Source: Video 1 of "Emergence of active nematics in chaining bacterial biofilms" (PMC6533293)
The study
The authors grow B. subtilis from isolated single bacteria on agarose plates, film the growing colonies by fluorescence time-lapse, and compare them with mechanical computer simulations, to ask how mechanical forces relate to the arrangement of cells in a biofilm.

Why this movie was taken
It is the basic description of the early stage of growth from one bacterium, on 1.5% agar at 21 °C, with no drug or inducer mentioned. The strain is most likely BAK47, laboratory strain 168 with GFP made constitutively (Pveg-sfGFP), though the movie legend does not name it. The paper calls this a chaining strain: cells stay attached after division. There is one panel, in greyscale; bright signal is GFP in the bacteria and black is the bare agar surface. Imaging was with a stereomicroscope, without a cover glass. The methods give 15 min between images, but many frames of this file are repeats. No clock or scale bar is seen in the frames supplied. Light exposure was adjusted during imaging as colonies grew, so brightness may not be comparable over time.

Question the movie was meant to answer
How do the shape and arrangement of the cells change as a single bacterium grows and divides on a solid surface?

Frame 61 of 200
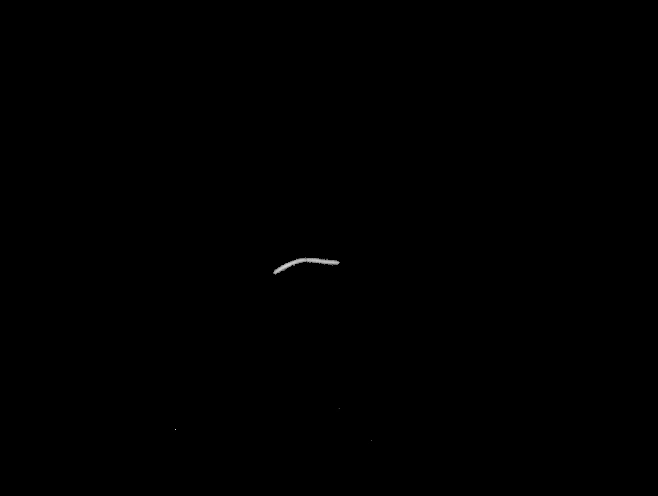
The system is a single lineage of *Bacillus subtilis* growing on nutrient agar. Each rod-shaped cell lengthens by inserting new peptidoglycan along its side wall while keeping its width nearly constant, then divides by building an FtsZ-guided septum across its middle. In chaining cells, the autolysins that would cut the shared septal wall are repressed (known from other work, PMC3163267), so daughters stay joined end to end. Because every cell elongates, the chain should lengthen roughly exponentially, and its ends must be pushed outward ever faster against friction and adhesion to the agar. Compression should therefore build up along the chain, highest near its middle. The experiment asks how this growth-generated force shapes the cells' arrangement.

The lineage began as a short rod, probably one or two cells, and has lengthened about 3.5-fold, slowly at first and then faster, as expected of a cell leaving lag phase. It is now one slender, unbranched filament, about a dozen times longer than wide, with both ends free and bare agar around it. It is probably several cells in a row, but GFP fills the cytoplasm and the septa are not resolved, so I cannot count them. The filament curves gently near its middle without folding. The short rod was already slightly curved, so this bend may come from how it settled on the surface rather than from buckling.

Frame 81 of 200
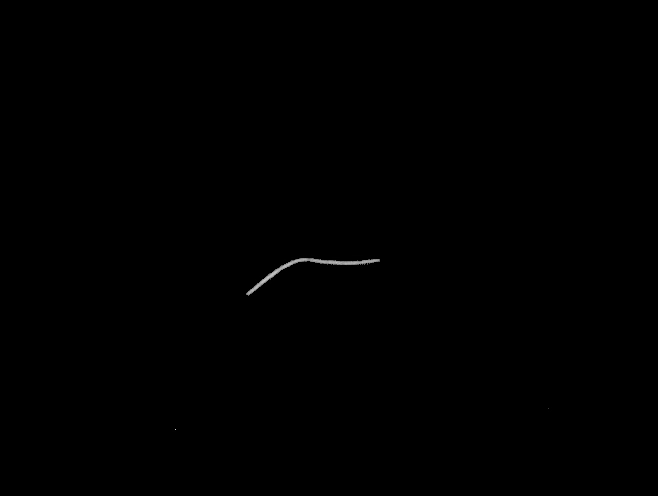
Every cell in the chain appears to be elongating, so the lineage has doubled its length while staying slender, unbranched and unbroken. The two arms either side of the bend lengthened by similar factors, and the ends advanced in progressively larger steps. This speed-up supports growth along the whole chain, as expected from side-wall insertion of peptidoglycan, over extension at the tips alone. Each image is held for exactly four frames, so the doubling took between four and five images; if images are 15 min apart, as the methods say, the chain doubles in about 70 min at 21 °C. The daughters remain joined, consistent with chaining, although the septa are still unresolved.

The bend stays almost fixed on the agar while both ends move away from it. That is expected if drag is similar on the two arms, leaving the middle nearly stationary and most compressed. One arm now slopes away more steeply, and the other has gained a shallow opposite curve, making a weak S. This may be early buckling, but uneven adhesion steering the ends could also produce it. The chain has not folded, so it still relieves growth mainly by sliding outward.

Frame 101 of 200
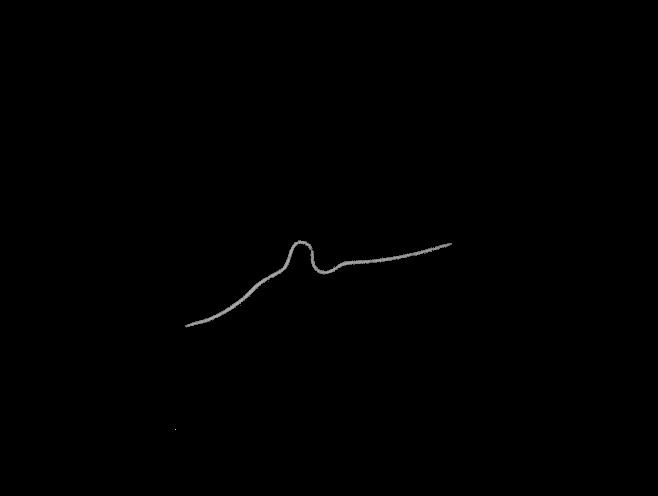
The chain has buckled. Its growing cells now push on its middle harder than the chain can withstand while staying nearly straight. Total length a little more than doubled, yet at first the old bend barely changed. It then sharpened, rose into a hump and became a steep-sided fold, with an opposite bend beside it. The ends moved apart in growing steps until the fold developed, then stopped speeding up as it took in some of the new length.

This strengthens the early-buckling reading of the weak S. Drag from both long arms probably adds up toward the centre, so compression should rise steeply with length. The existing bend probably set the exact site, with adhesion to the agar contributing. The fold is short while the outer arms remain gently curved, as expected if the agar resists sideways sliding. The chain remains unbroken, so its shared septal walls have so far survived this bending.

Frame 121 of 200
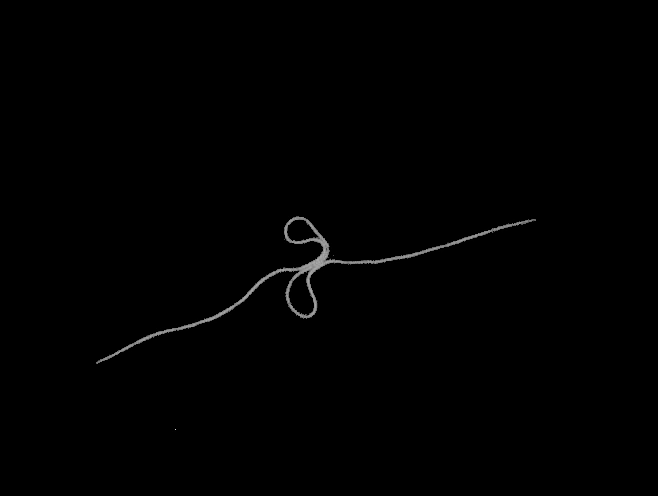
The growing chain has collapsed its central buckle into a compact knot of hairpins. Compression first deepened the hump and the opposite bend into an S. One arm's shoulder then met the limb joining the two bends, closing the first loop. The contact lengthened as that limb wrapped around the shoulder, and finally the other arm pressed in, closing the second loop. Total length again roughly doubled, but the end-to-end distance grew only about 1.7-fold, so the fold took up the difference, probably fed partly by cells pushed inward from both arms.

Where segments touch, they run side by side, so one lineage now has locally parallel cells. Continued pushing probably packs them, perhaps helped by capillary attraction in the surface water film or by cell adhesion; stacking is unresolved. The loops stay rounded, consistent with the bending stiffness of turgid, walled cells. Both ends still advance, so the outer arms keep sliding.

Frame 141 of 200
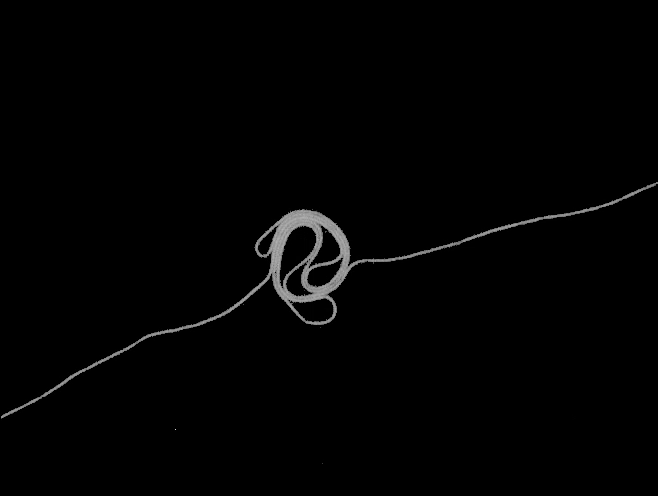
The chain is winding its knot into a compact coil, because cells growing inside it add length faster than the crowded strands can slide out. The two hairpins first lengthened into doubled strands forming an S. The limb joining them then bowed and swung round by more than a quarter turn, always in the same sense, while neighbouring strands wrapped around it. The arms probably help by pushing inward from opposite sides along offset lines, which would exert a torque.

The coil's rim is now several parallel strands thick, so alignment has spread beyond the first contacts, but bare gaps remain inside and two hairpin tips still protrude. Stiff walls probably resist the tighter turns needed to fill those spaces; stacking remains unresolved.

Bends in one outer arm kept almost the same place as its end advanced, suggesting that cells slide along their existing track. Both arms now reach the edge of view, so total length can no longer be followed.

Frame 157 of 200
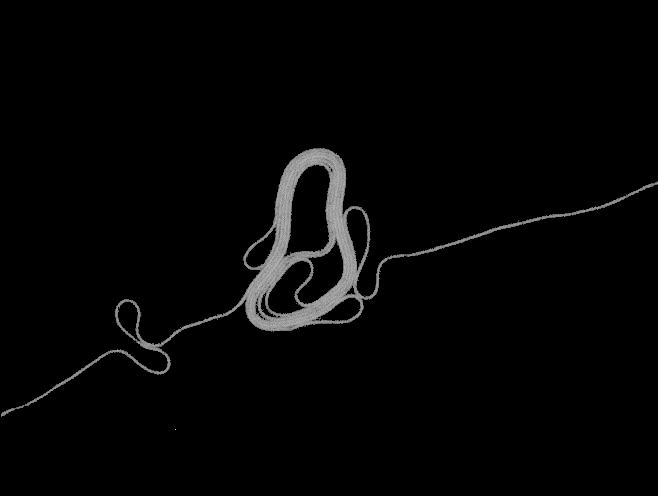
The chain now relieves compression at several sites, because the central coil no longer takes up enough of the arms' growth. Both arms buckled early: one at its old bend far from the coil, the other where it leaves the coil. The distant buckle grew into an S whose limbs now touch, much as the first fold did; the nearer one became a hairpin pressed along the coil. Drag has probably built up along each lengthening arm, while the larger coil resists being pushed or turned. Existing bends then choose the sites.

Within the coil, winding has largely given way to elongation. Aligned strands lengthen together as a thickening bundle that has roughly doubled the coil's length, mostly across the arms' axis. The upper gap enlarges rather than fills, as expected when a growing closed band resists sharp bending. The flanks now curve inward, perhaps because the bundle itself is starting to buckle. No break is visible.

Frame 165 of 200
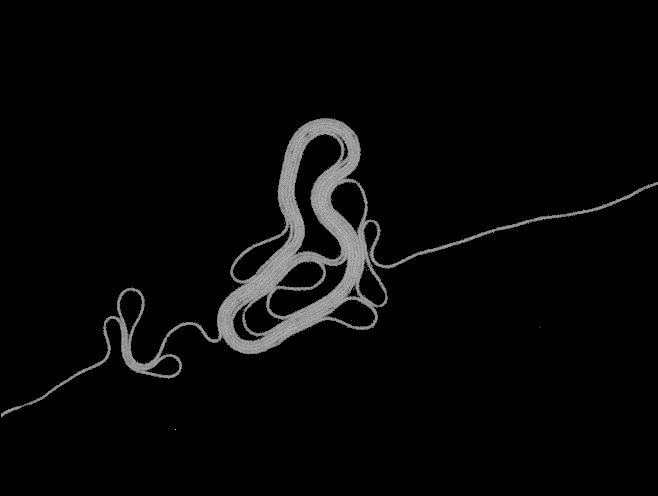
The thick bundle is now buckling as a unit, which confirms the earlier suspicion. Its growing strands lengthen together faster than the coil can spread, so one flank's shallow inward curve deepened into a sharp bend, with a gentler waist opposite. The strands stay mostly parallel through these bends, and the bundle bends more broadly than the single-strand hairpins, as expected if side-by-side strands together resist bending more. Along the inside of the upper turn a few strands have separated, probably because neighbours slide past one another.

Both ends of the coil also advanced. The lower end moved toward the distant fold, shortening the gap between them, and the arm there became wavy, squeezed by this advance as well as by its own growth. The distant fold's limbs now run together as a short bundle, itself bent, with another bend outside it, so the chain repeats the centre's sequence at smaller scale. The other arm added a loop beside the coil. A brief gap in that hairpin was continuous again later, so it was probably an imaging dropout, not a break.

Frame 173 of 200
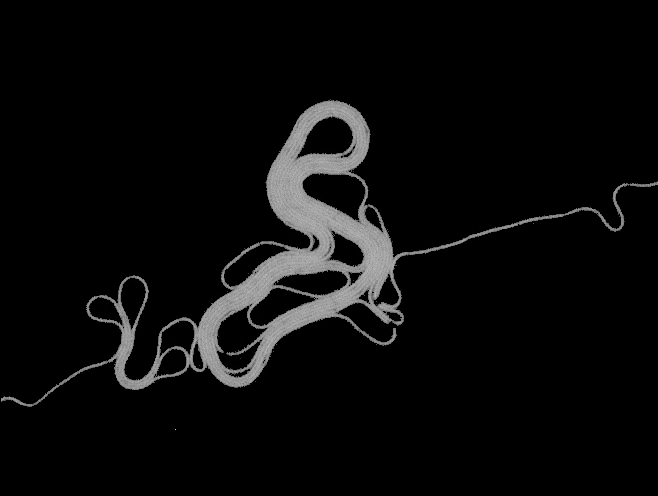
The bundle's buckle has closed on itself. The sharp inward bend kept deepening until it met the opposite flank, then pressed against it along a growing length. The two flanks now run together as one bundle roughly twice as thick, pushed outward into a bulge. The upper gap, which earlier only widened, is therefore being closed by buckling of the whole bundle, repeating the first single-strand fold with many aligned strands.

Beside the coil, the squeezed hairpins look interrupted, first at one tip and then in several strands. These are probably not breaks of the septal walls. Most of the gaps lie over the same small patch of agar as the earlier transient gap, although the hairpins have meanwhile been pushed past it. A fixed feature there, perhaps a pit or particle, could hide or deflect whichever strands cross it. Another gap in an outer hairpin, a little farther away, and a possible one in an inner strand cannot be explained that way and stay undecided.

The distant fold gained another lobe and its neighbouring arm now presses on the coil, while the opposite arm kinked and then buckled at a new site, so compression continues in both arms.

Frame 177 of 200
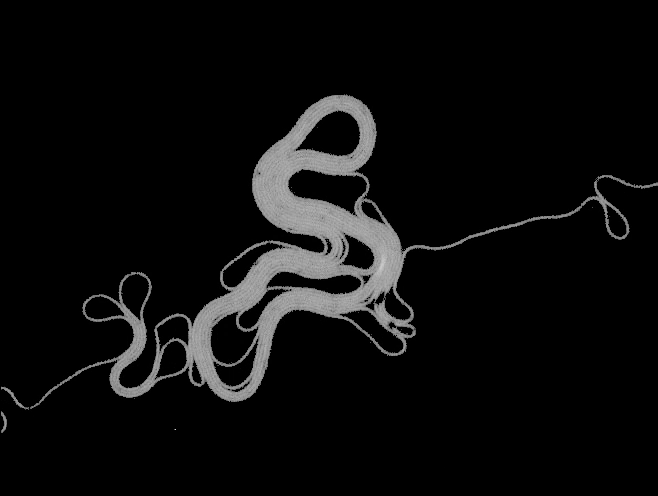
The bundle is now probably starting to spill out of its single layer. At its sharp bend beside the interrupted hairpins, a streak along the inner, concave side has become locally brighter, which a change in exposure cannot explain. Growing strands there have little room to slide, so some have probably been squeezed up over their neighbours, stacking GFP-filled cells; tighter packing is the alternative.

Just below, more strands look ragged and interrupted, but again around the same patch of agar, and different strands lie over it now. That favours a fixed feature hiding or deflecting strands over walls snapping under load. The suspected gap in the inner strand is now continuous, and the outer hairpin that looked open is whole again, so those were probably dropouts.

Elsewhere buckling continues. Both flanks of the lower coil have bent more deeply in the same sense, turning its end more steeply, while their strands stay parallel. The opposite arm's kink has closed into a loop with touching limbs, and another curved segment has entered view beyond the distant fold.

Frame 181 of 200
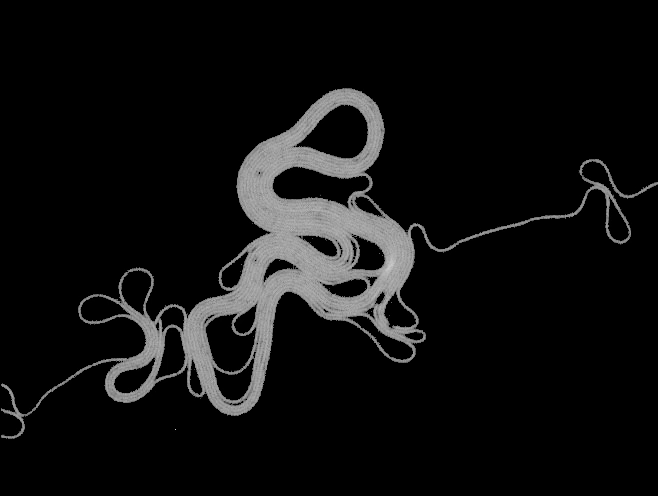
The lineage is now folding bundle against bundle, because its growing strands still lengthen faster than the coil can spread. The two lower flanks arched further together until the inner one met the thick bundle above, and the outer one pressed into the inner one's hollow. Open gaps have become small closed pockets, and many-stranded, locally aligned domains now abut, while the large bend opposite bulged farther outward.

At the sharp bend, the bright patch persists and has broadened along the concave side. This strengthens the case for cells being squeezed upward where compression is highest, although denser packing is still possible.

The ragged strands just below now run mostly as smooth, continuous curves around a small dark pocket, which sits exactly where the earlier gaps were. The chain was therefore probably never broken there: strands pass around a fixed spot on the agar that holds no cells.

Both arms remain compressed. One buckled into a fresh arch and dip where it leaves the coil, and its distant loop gained an opposite lobe; beyond the other arm's fold, a new bend now touches its neighbouring strand.

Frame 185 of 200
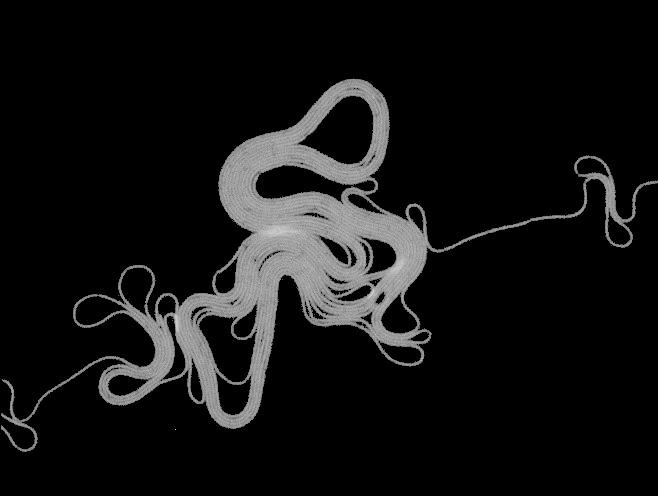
The colony is now probably stacking at several sites, as bundles that keep growing are driven into one another. A new bright patch has appeared where the lower arch presses on the thick bundle above, while neighbouring strands are no brighter, so exposure cannot explain it. The older patch at the sharp bend persists, and a smaller one marks where the distant fold's arm meets the coil's flank. The new site lies along a contact between bundles, so lack of sliding room inside a tight bend, my earlier explanation, is not the only route. Squeezing between bundles probably lifts cells over their neighbours, though one bundle riding over another, or denser packing, could look similar.

Beside these crowded sites, strands have separated into curved, mostly continuous filaments, especially in the lower flank, so lateral cohesion is weak enough for bending to peel bundles apart. The large upper bend still bulges outward. Along the opposite arm, the arch beside the coil became a narrow hairpin, and the distant loops sheared into an S with touching limbs.

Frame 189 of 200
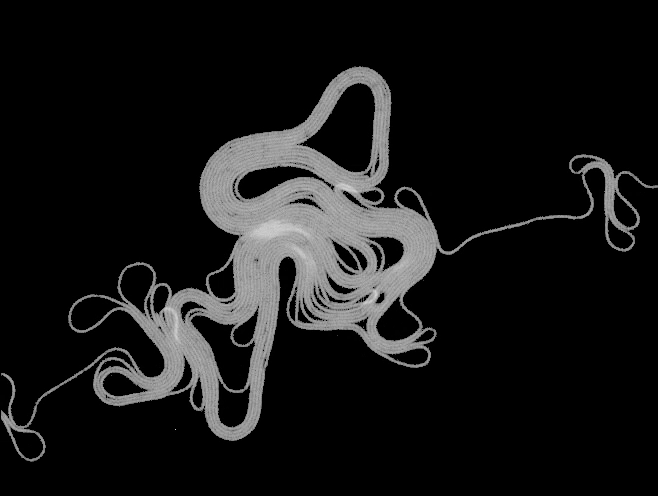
The colony is now adding a probable second layer along its bundle contacts, since growing strands have less and less room to spread sideways. The patch where the lower arch pushes into the thick bundle has widened into a crescent following the contact, as expected if one bundle's edge is riding over the other. New streaks mark the concave inner side of the lower arch and the place where the upper loop has come down onto the bundle below, turning an open gap into a closed pocket.

By the distant fold, overlap is seen more directly. The arm's small hairpin lay on bare agar there until the neighbouring bundles closed in from both sides; it now shows as a brighter single-chain line running across other strands. A lone filament traced across others must lie over or under them, which dense packing cannot produce.

The older patch at the sharp bend has largely faded as that bend rounded and its inner space opened, so whatever piled up there, overlap or dense packing, was probably reversible.

The coil still bulges outward, and the arch's far limb has fanned further into mostly continuous filaments. In the opposite arm, the distant S gained another lobe pressed against its limbs.

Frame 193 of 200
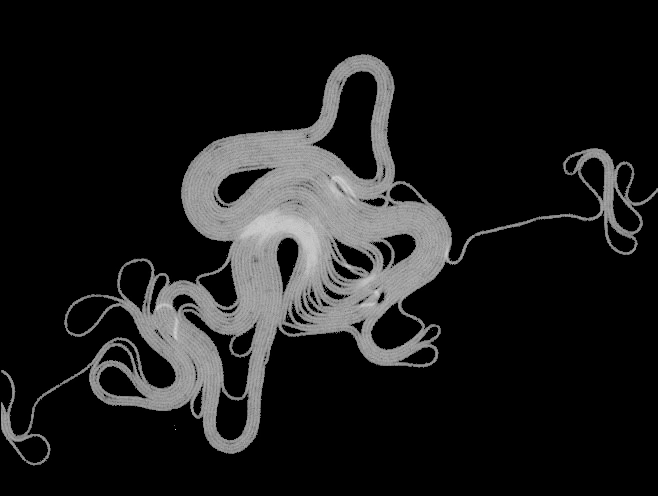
The second layer is probably spreading from separate contacts into a continuous sheet, as the arch's bundle keeps growing while jammed against the thick bundle. The crescent along their contact and the streak on the arch's concave side have merged into one broad bright band, covering the crown and running down one limb. Neighbouring strands are no brighter, and individual strand lines are blurred within the band, which favours overlapping chains over denser packing in one layer. The band now reaches the arch's inner edge, so an overriding edge at the contact no longer accounts for all of it; the arch itself is probably lifting too.

By the distant fold, the hairpin still crosses other strands as a bright line. One of its limbs has hardly moved while the bundles around it shifted, so it is probably held against the agar with strands growing over it.

The fanned limb has swung against its partner, sealing the arch's hollow into a pocket. Its strands have spread farther yet remain largely continuous, and more bright spots mark where they converge on the opposite flank. Slits within the thick bundle have narrowed and the large upper bend's gap has shrunk, while the upper and lower loops lengthen outward, where bare agar still gives growing cells room.

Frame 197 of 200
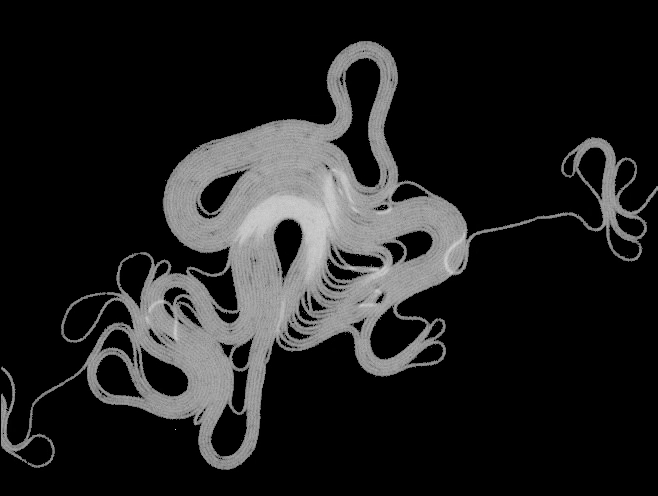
The second layer is still spreading, and a second single-chain crossing now makes overlap the best explanation. Where the opposite arm leaves the coil, its small hook lay on bare agar with one limb against the coil; the growing flank has since advanced over that place, and the hook now shows as a brighter single-chain loop crossing the bundle, like the hairpin by the distant fold. The hook stayed near its old position while the flank's edge moved past it, so the flank probably rode over a chain stuck to the agar, though which is on top is unresolved.

In the centre, the bright band has thickened across the arch's crown and runs farther down both limbs, covering about twice its former area. Its lower edges fray into streaks parallel to the strands, so overlap probably extends along chains as they elongate. The streaks beside the upper loop have lengthened, one of them joining the band, and a new streak follows the seam closing the arch's pocket, again where bundles press together.

Meanwhile the coil still bulges onto free agar, and beside the distant fold neighbouring strands have merged into a thicker aligned bundle. Growth is therefore relieved both sideways and, probably, upward.

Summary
*Bacillus subtilis* cells in this lineage elongate and divide but stay joined, so growth feeds length into one continuous chain. Drag on the agar resists that lengthening and probably compresses the chain. Each image is held for four frames; if images are 15 min apart, the file spans about 12 h and the chain doubles every 65–70 min between frames 61 and 101.

A short rod, probably one or two cells, became a gently bent filament by frame 61. It lengthened along its whole length while its ends slid outward (61–81), then buckled near the middle by frame 101. By frame 121 the buckle had closed into two hairpins. These wound into a coil of parallel strands (141), and new folds formed in both arms (157). The coil's bundle then bent as a unit (165) and folded onto itself (173). Apparent breaks at 161–177 mostly lay around one fixed spot on the agar, which later remained as a small empty pocket between continuous strands, so I do not count them as breaks.

Bright patches appeared from 177, mostly where bundles bent sharply or pressed together. Single chains crossed other strands by the distant fold (from 189) and where the opposite arm leaves the coil (197). By 193–197 the central patches had merged into a broad band. Chains are probably overlapping there, so growth is relieved upward as well as outward.

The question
The movie answers partly. It clearly shows how the chain's arrangement changes: a short rod, a slender filament (61), a localized buckle (101), paired hairpins (121), locally parallel bundles (141–157), folding of whole bundles (165–185), and probable stacking (177–197). Alignment is therefore produced by folding one lineage onto itself, giving aligned domains that bend and abut.

It does not show individual cell shape, because septa are unresolved. Compression as the cause is inferred from where and when bends form; no force was measured. Two companion movies fit that inference. A chaining strain in liquid stayed a long, gently wavy filament without a tight fold in the 17 h shown, and non-chaining cells on agar slipped past each other into jagged packs without hairpins or coils. Tight folding therefore seems to need both joined cells and a surface that resists sliding, although the liquid strain was also induced with IPTG. Drag spread along a growing chain is known to cause localized buckling in another system, *E. coli* in a liquid crystal (PMC13506060). Overlap rests on brightness and two visible crossings, without height data. This is one colony.

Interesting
Folding repeats at increasing scale. Single strands made narrow hairpins (121), whereas thick bundles made broader bends (165–185). Meanwhile the area covered kept doubling about every four images, so crowding did not detectably slow growth. Side-by-side chains may share bending stiffness through cohesion. I am confident of the pattern, less of the cause. Test: measure bend size against strand number, varying agar stiffness and matrix genes such as *epsA-O* or *tapA*, after checking that this strain makes matrix, since domesticated strains form poor biofilms (PMC3163267).

Brightness at the first sharp bend faded as that bend opened (189), but the central band spread (193–197). Early overlap may be reversible until surrounding bundles pin it. The non-chaining colony also developed a bright, probably multilayered core, so stacking does not require chaining, although buckling may decide where it starts here. I am sure of the fading, unsure that it was stacking. Test: confocal height imaging at fixed exposure in both strains.

In the arch's limb, strands fanned into separate, mostly continuous curves (185–197), while neighbouring bundles stayed tight. Unequal strand lengths or weak lateral adhesion could let bending peel them apart. The fanning is clear; its cause is a guess. Test: label membranes to measure growth and sliding of each strand, and vary surface moisture to change capillary attraction.

